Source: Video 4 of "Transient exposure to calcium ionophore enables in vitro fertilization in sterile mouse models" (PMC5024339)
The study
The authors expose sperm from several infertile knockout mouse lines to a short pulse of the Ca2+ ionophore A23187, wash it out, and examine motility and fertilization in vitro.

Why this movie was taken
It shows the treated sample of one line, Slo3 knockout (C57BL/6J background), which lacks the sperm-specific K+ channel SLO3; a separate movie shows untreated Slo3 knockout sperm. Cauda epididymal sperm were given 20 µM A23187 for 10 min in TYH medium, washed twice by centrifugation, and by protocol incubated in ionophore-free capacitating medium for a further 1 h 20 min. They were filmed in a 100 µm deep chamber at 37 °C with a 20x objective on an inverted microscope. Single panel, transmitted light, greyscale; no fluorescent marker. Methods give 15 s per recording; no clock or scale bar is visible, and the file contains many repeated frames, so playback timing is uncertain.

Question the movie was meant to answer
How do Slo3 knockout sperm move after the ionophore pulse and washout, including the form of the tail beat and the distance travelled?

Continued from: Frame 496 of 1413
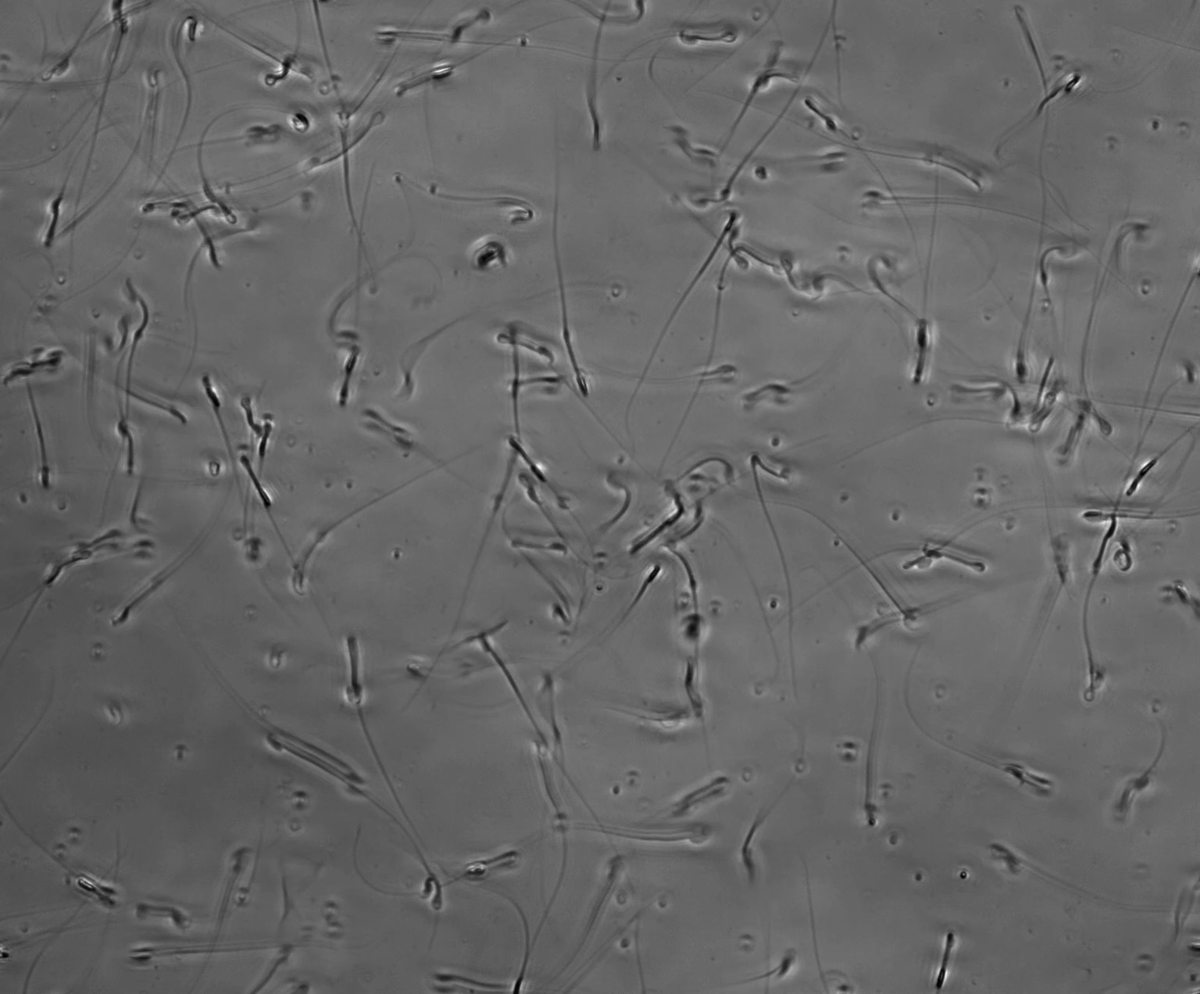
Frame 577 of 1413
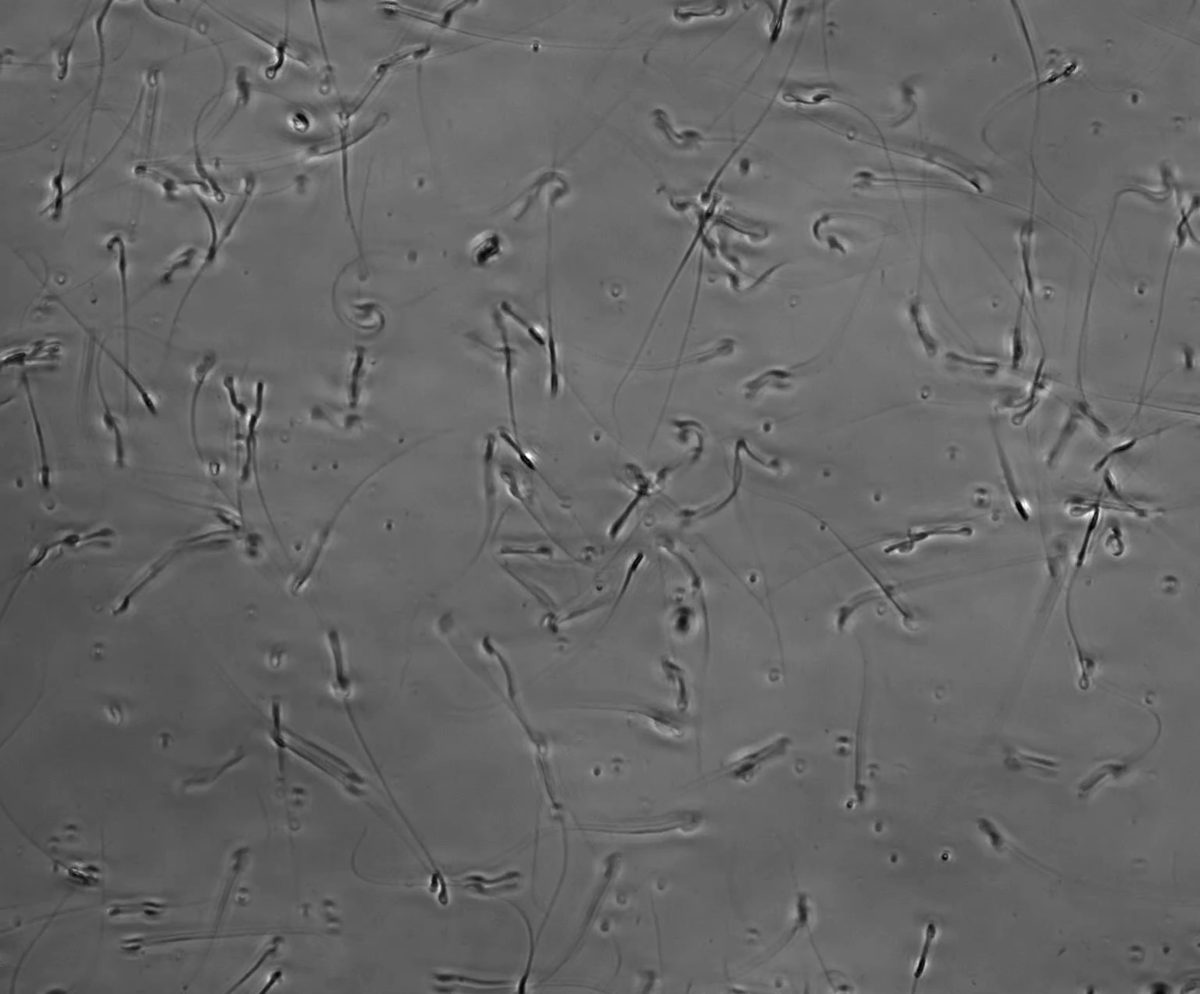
The free sperm cross open ground quickly. In the lower left open area, two sperm converge on the large hairpin: one comes down from beside an attached sperm, the other swims up from below, alternating between straight and hooked. Each covers roughly two and a half head-and-midpiece lengths within the interval. They meet at the end of the hairpin and cross there, the first already heading away while the second arches over the fold, which stays closed. The crossing bends them but does not stop them, so contact here is brief, and travel in this treated sample is greater than trapped cells suggest.

Power output persists at the trapped sites. The sperm anchored in the central cluster unrolls from a loop, straightens, then hooks again. Beside the upper central cluster, a freer sperm keeps a deep hook to the same side with little net progress, nearly losing focus once, so it may be rolling or bending out of plane. High curvature with poor progress remains compatible with Ca2+-supported hyperactivation, though rolling would hide beat asymmetry, and ionophore dependence requires comparison with untreated cells.

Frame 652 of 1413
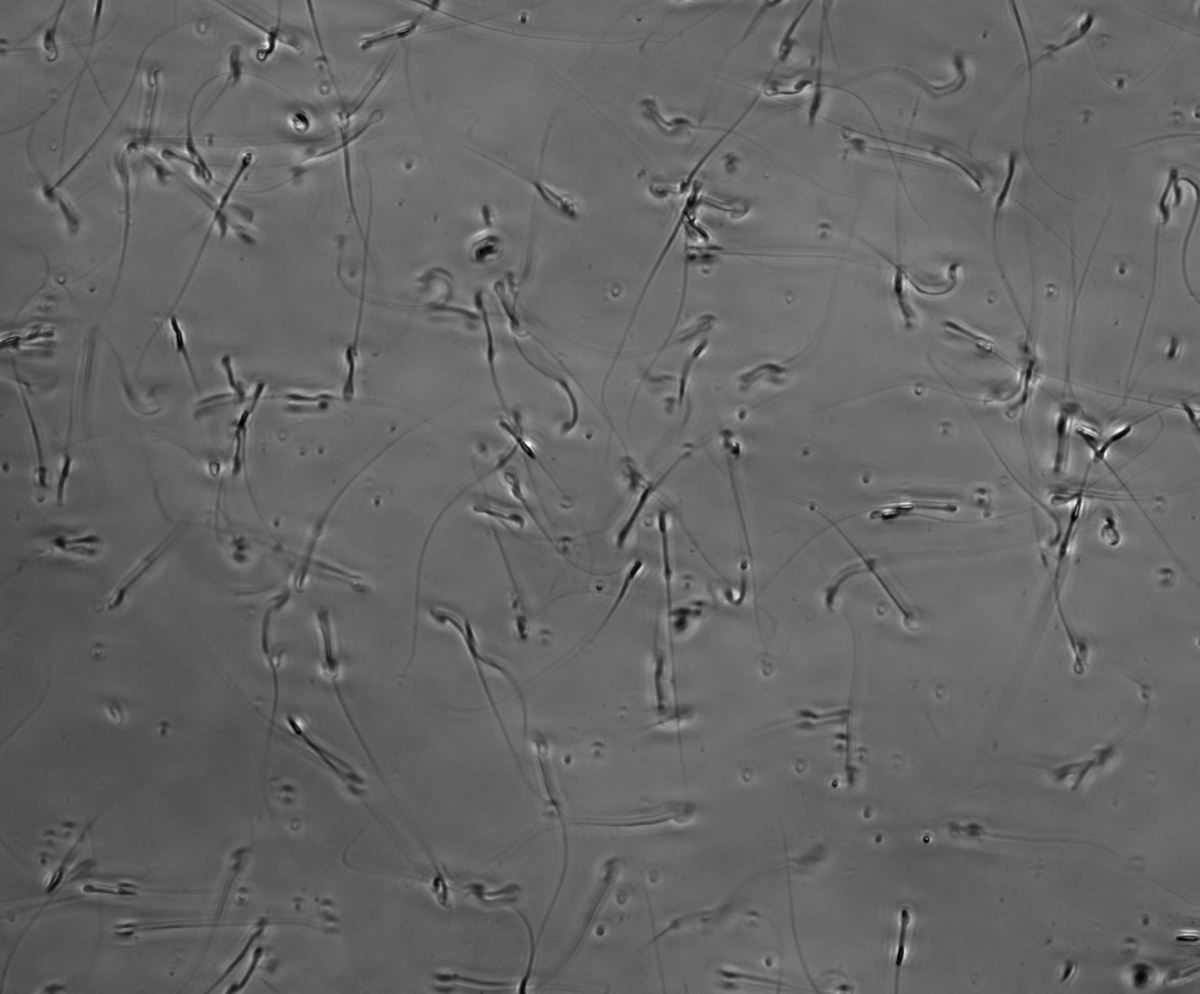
Some motile sperm turn deep bends into slow net travel. In the open area right of the upper central cluster, one sperm stays curled as a deep C or U in every clear view, turns as it goes, and advances steadily by a fraction of a cell length until it meets a straighter neighbour. Strong curvature with modest, turning progress fits a hyperactivation-like beat in the absence of SLO3. Ca2+ signalling persisting after washout may support it, although nothing here reports Ca2+.

At the large lower-left hairpin, the two sperm that crossed now part. One swims off to the lower left and out of the area with its front end nearly straight. The other arches at the end of the fold, straightens and works on past it by at least a head-and-midpiece length. Neither is captured, and neither opens the fold, so the hairpin acts as a passive obstacle that vigorous bending can clear.

Near the central cluster, another sperm swings through a wide C to nearly straight with a terminal hook, still tethered. The isolated hairpin right of centre remains folded.

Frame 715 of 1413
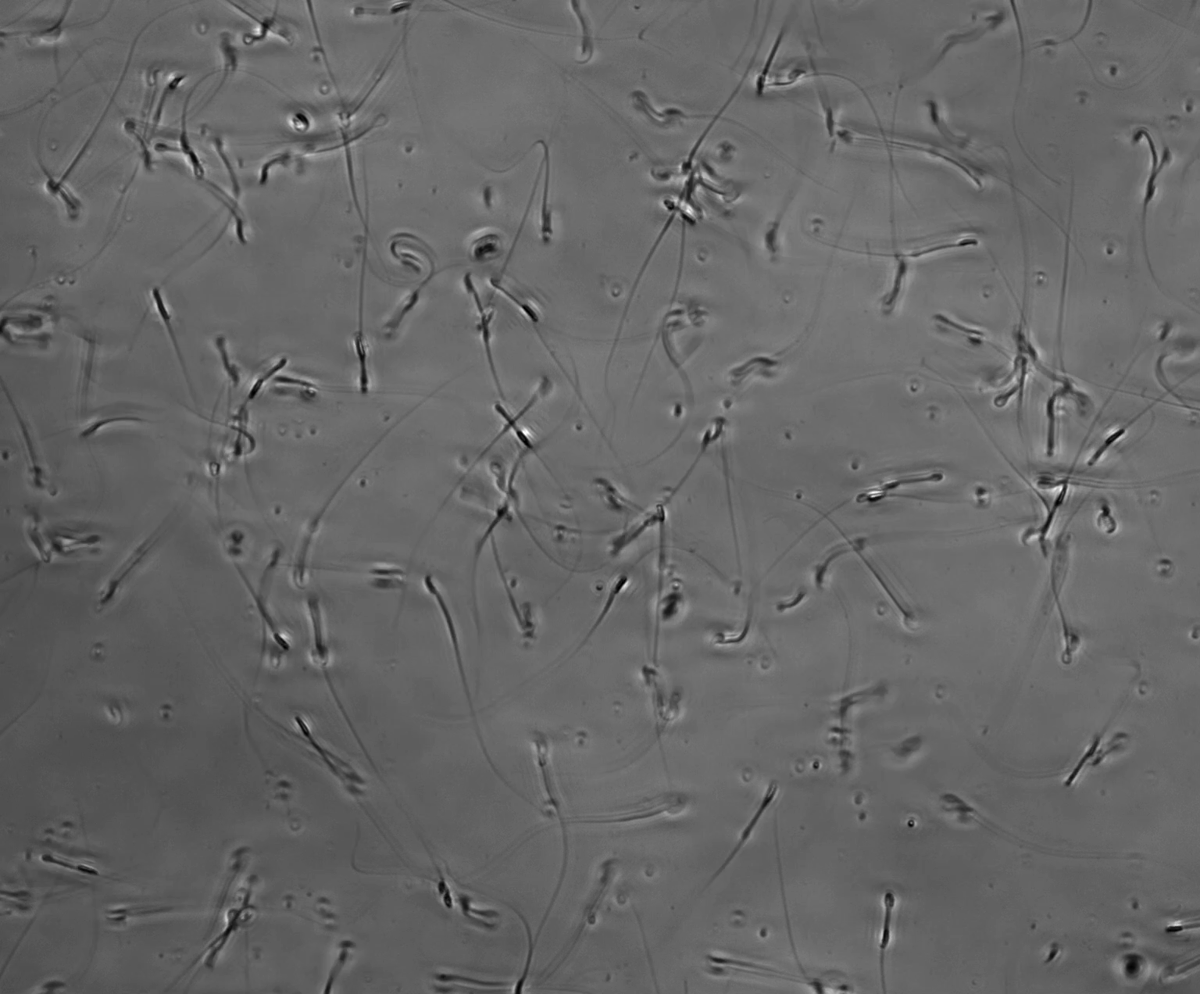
The bending sperm now show two tempos. In the upper right, one sperm keeps the same upward hook in image after image through the first half of the interval, then is nearly straight through the rest, without moving off. Its axoneme is probably holding one curvature before switching; in other work, high Ca2+ can hold sperm tails bent. A fast beat sampled at similar phases could mimic this, though an unbroken run of matching images makes that less likely. Right of the upper central cluster, another sperm appears as a Z, a C and a loop with little travel, implying more frequent cycling.

By the rounded body above the cluster, a free sperm curls its front end into a C, opens it, then coils it tightly again while its thin tail trails around the outside; a folded-looking neighbour swings just beneath. The deepest bend therefore lies at the head and midpiece, not at the tail tip.

Progress is not confined to deep bends: in the lower open area, what is probably one sperm advances a fraction of a cell length while becoming almost straight. That gentler form argues against one uniform hyperactivated response. The isolated hairpin stays folded.

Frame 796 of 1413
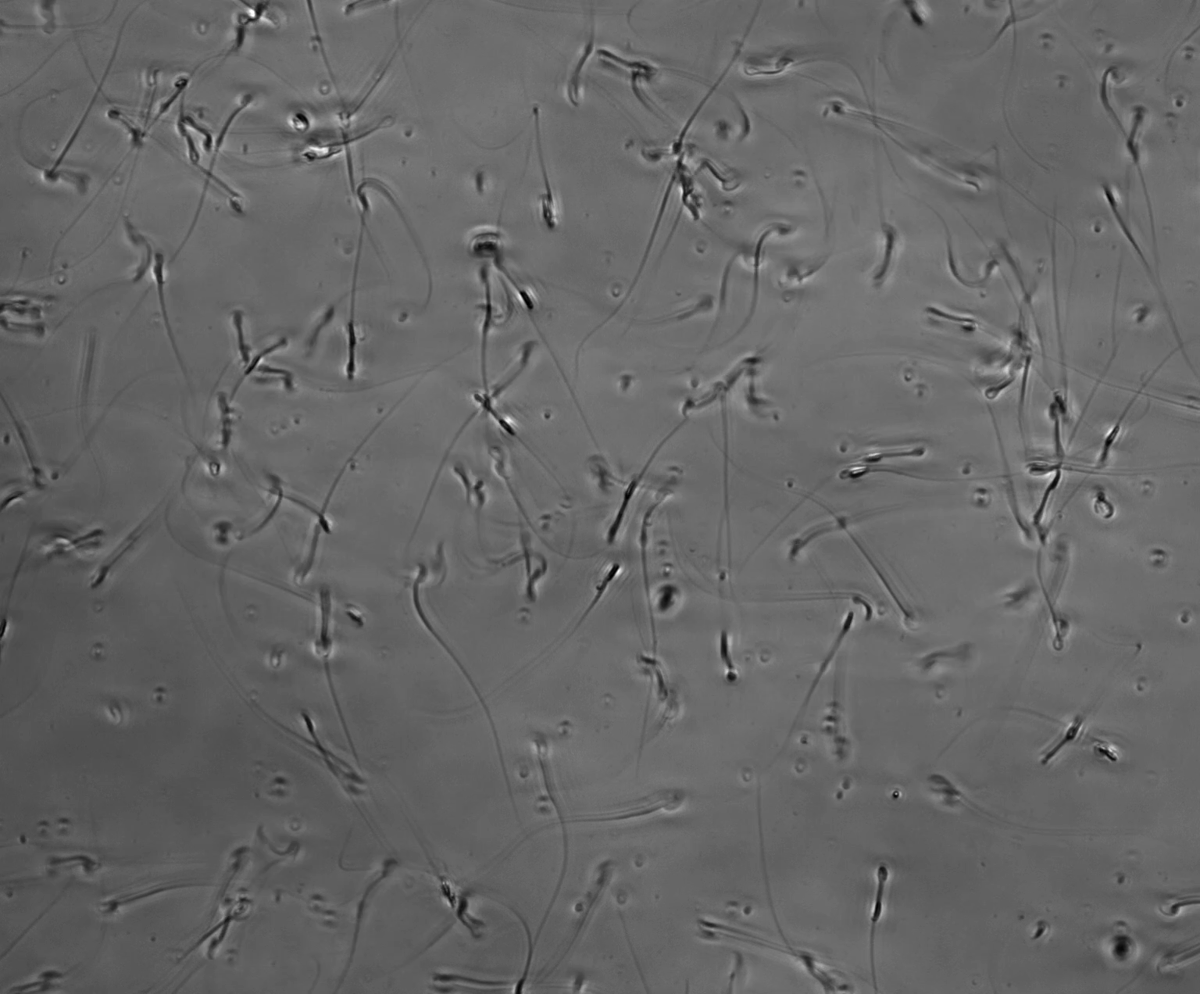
Several sperm still power full bend-and-relax cycles in place, while others travel freely. Beside the rounded body, a front-end curl persists through the first half of the interval, opens into a broad arch, curls again and reopens. This fits a bend held and then released, although it could be a fast beat sampled at similar phases. Repeated reopening makes a fixed fold unlikely here; dynein can still reverse this curvature.

In the open area below the isolated hairpin, two sperm each gain about three head-and-midpiece lengths on fairly direct paths. One hooks and straightens as it climbs. The other is often blurred, and a third beside it advances about half as far. Bending and travel are thus coupled in these cells, so the poor progress elsewhere reflects attachment and crowding as well as beat form.

Right of the upper central cluster, what is probably the same looped sperm opens into a nearly straight form with little travel. One cell relaxing while another bends shows no shared, population-wide state. The sharply folded sperm above the rounded body and the isolated hairpin keep their folds, so beating neighbours coexist with cells whose structural defect the pulse has not corrected.

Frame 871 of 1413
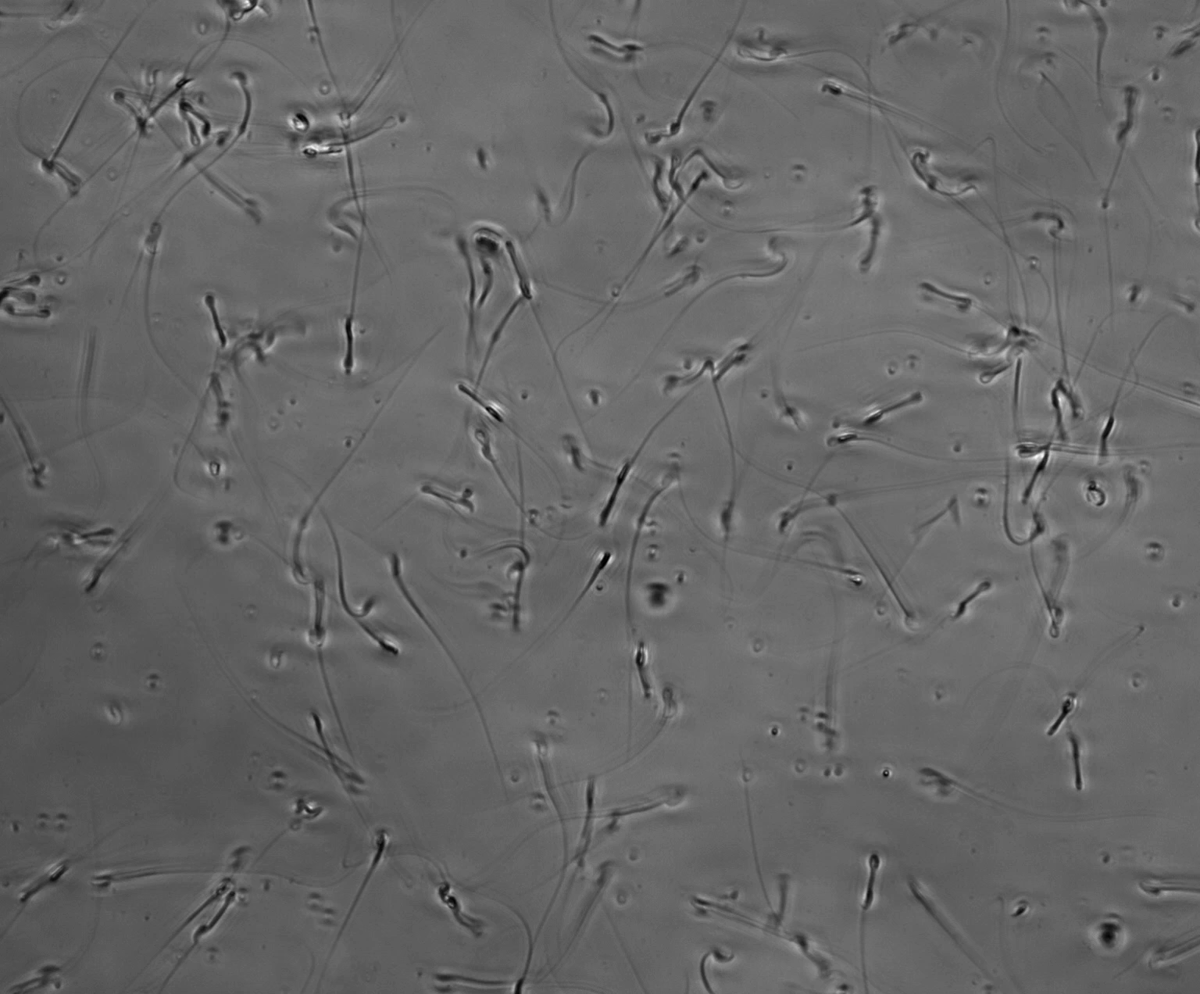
Some axonemes now carry opposing bends at the same time. Right of the upper central cluster, one sperm goes from S-shaped to nearly straight, then through hooked forms and another S, ending in a hooked curve with little net travel. Opposite curvatures along one tail imply that dynein activity switches sides along its length, as in a propagating wave. That fits a vigorous beat better than a permanently Ca2+-locked hook, though it is not specific to hyperactivation.

Just below, what is probably one free sperm changes from a deep C to a straighter form and advances about two head-and-midpiece lengths toward the isolated hairpin. Travel again accompanies less curvature, unlike cells whose deep bends bring little progress. In the right-hand tangle, a trapped sperm ends in a J-shaped hook.

The isolated hairpin's parallel segments gradually splay: one pivots outward as a straight rod while the other stays where it was. The two are therefore probably touching cells rather than arms of one fold. A push or weak beating could swing the rod; it does not show rescue.

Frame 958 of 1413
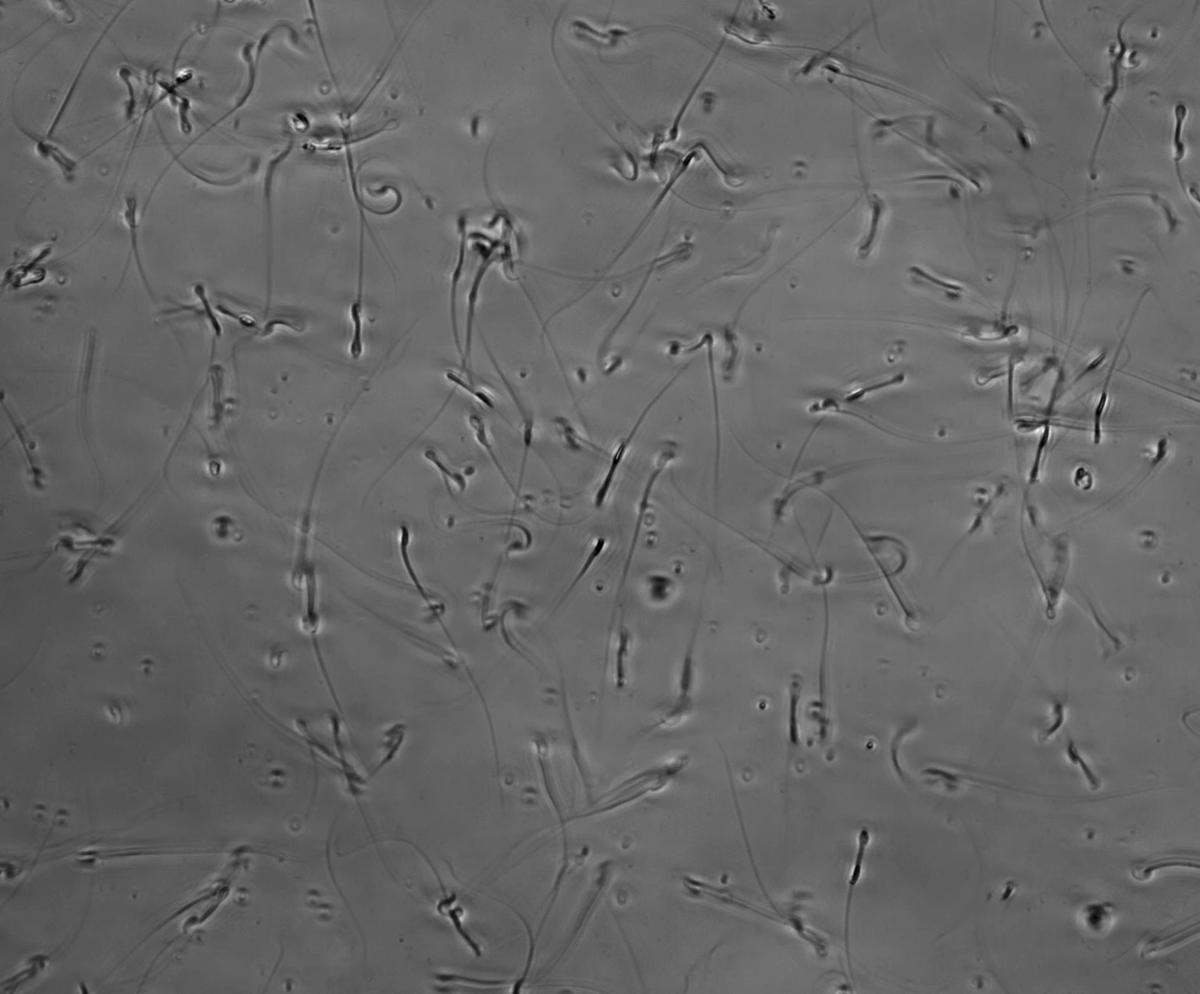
The motile cells still divide between repeated bending on the spot and slower travel with a gentler tail. Right of the upper central cluster, one sperm shows a hook, what is probably the same cell nearly straight, then hooks again to the same side in place. Below the central cluster, another keeps the same tight hook through most of the interval, in successive images. Such same-sided curvature fits Ca2+-biased dynein activity; the unbroken run favours a bend that is really held, although a fast beat sampled at similar phases could still look alike.

Right of centre, near the isolated hairpin, what is probably one free sperm advances along a weakly curved path by roughly a head-and-midpiece length, until it reaches a bent neighbour and can no longer be followed securely. This again links progress with shallower bending.

Near the rounded body, a sperm's front end finishes tightly coiled after looser forms, its thin tail arching away, so its curvature is active. The isolated pair shows no clear further splaying, so no progressive rescue is visible.

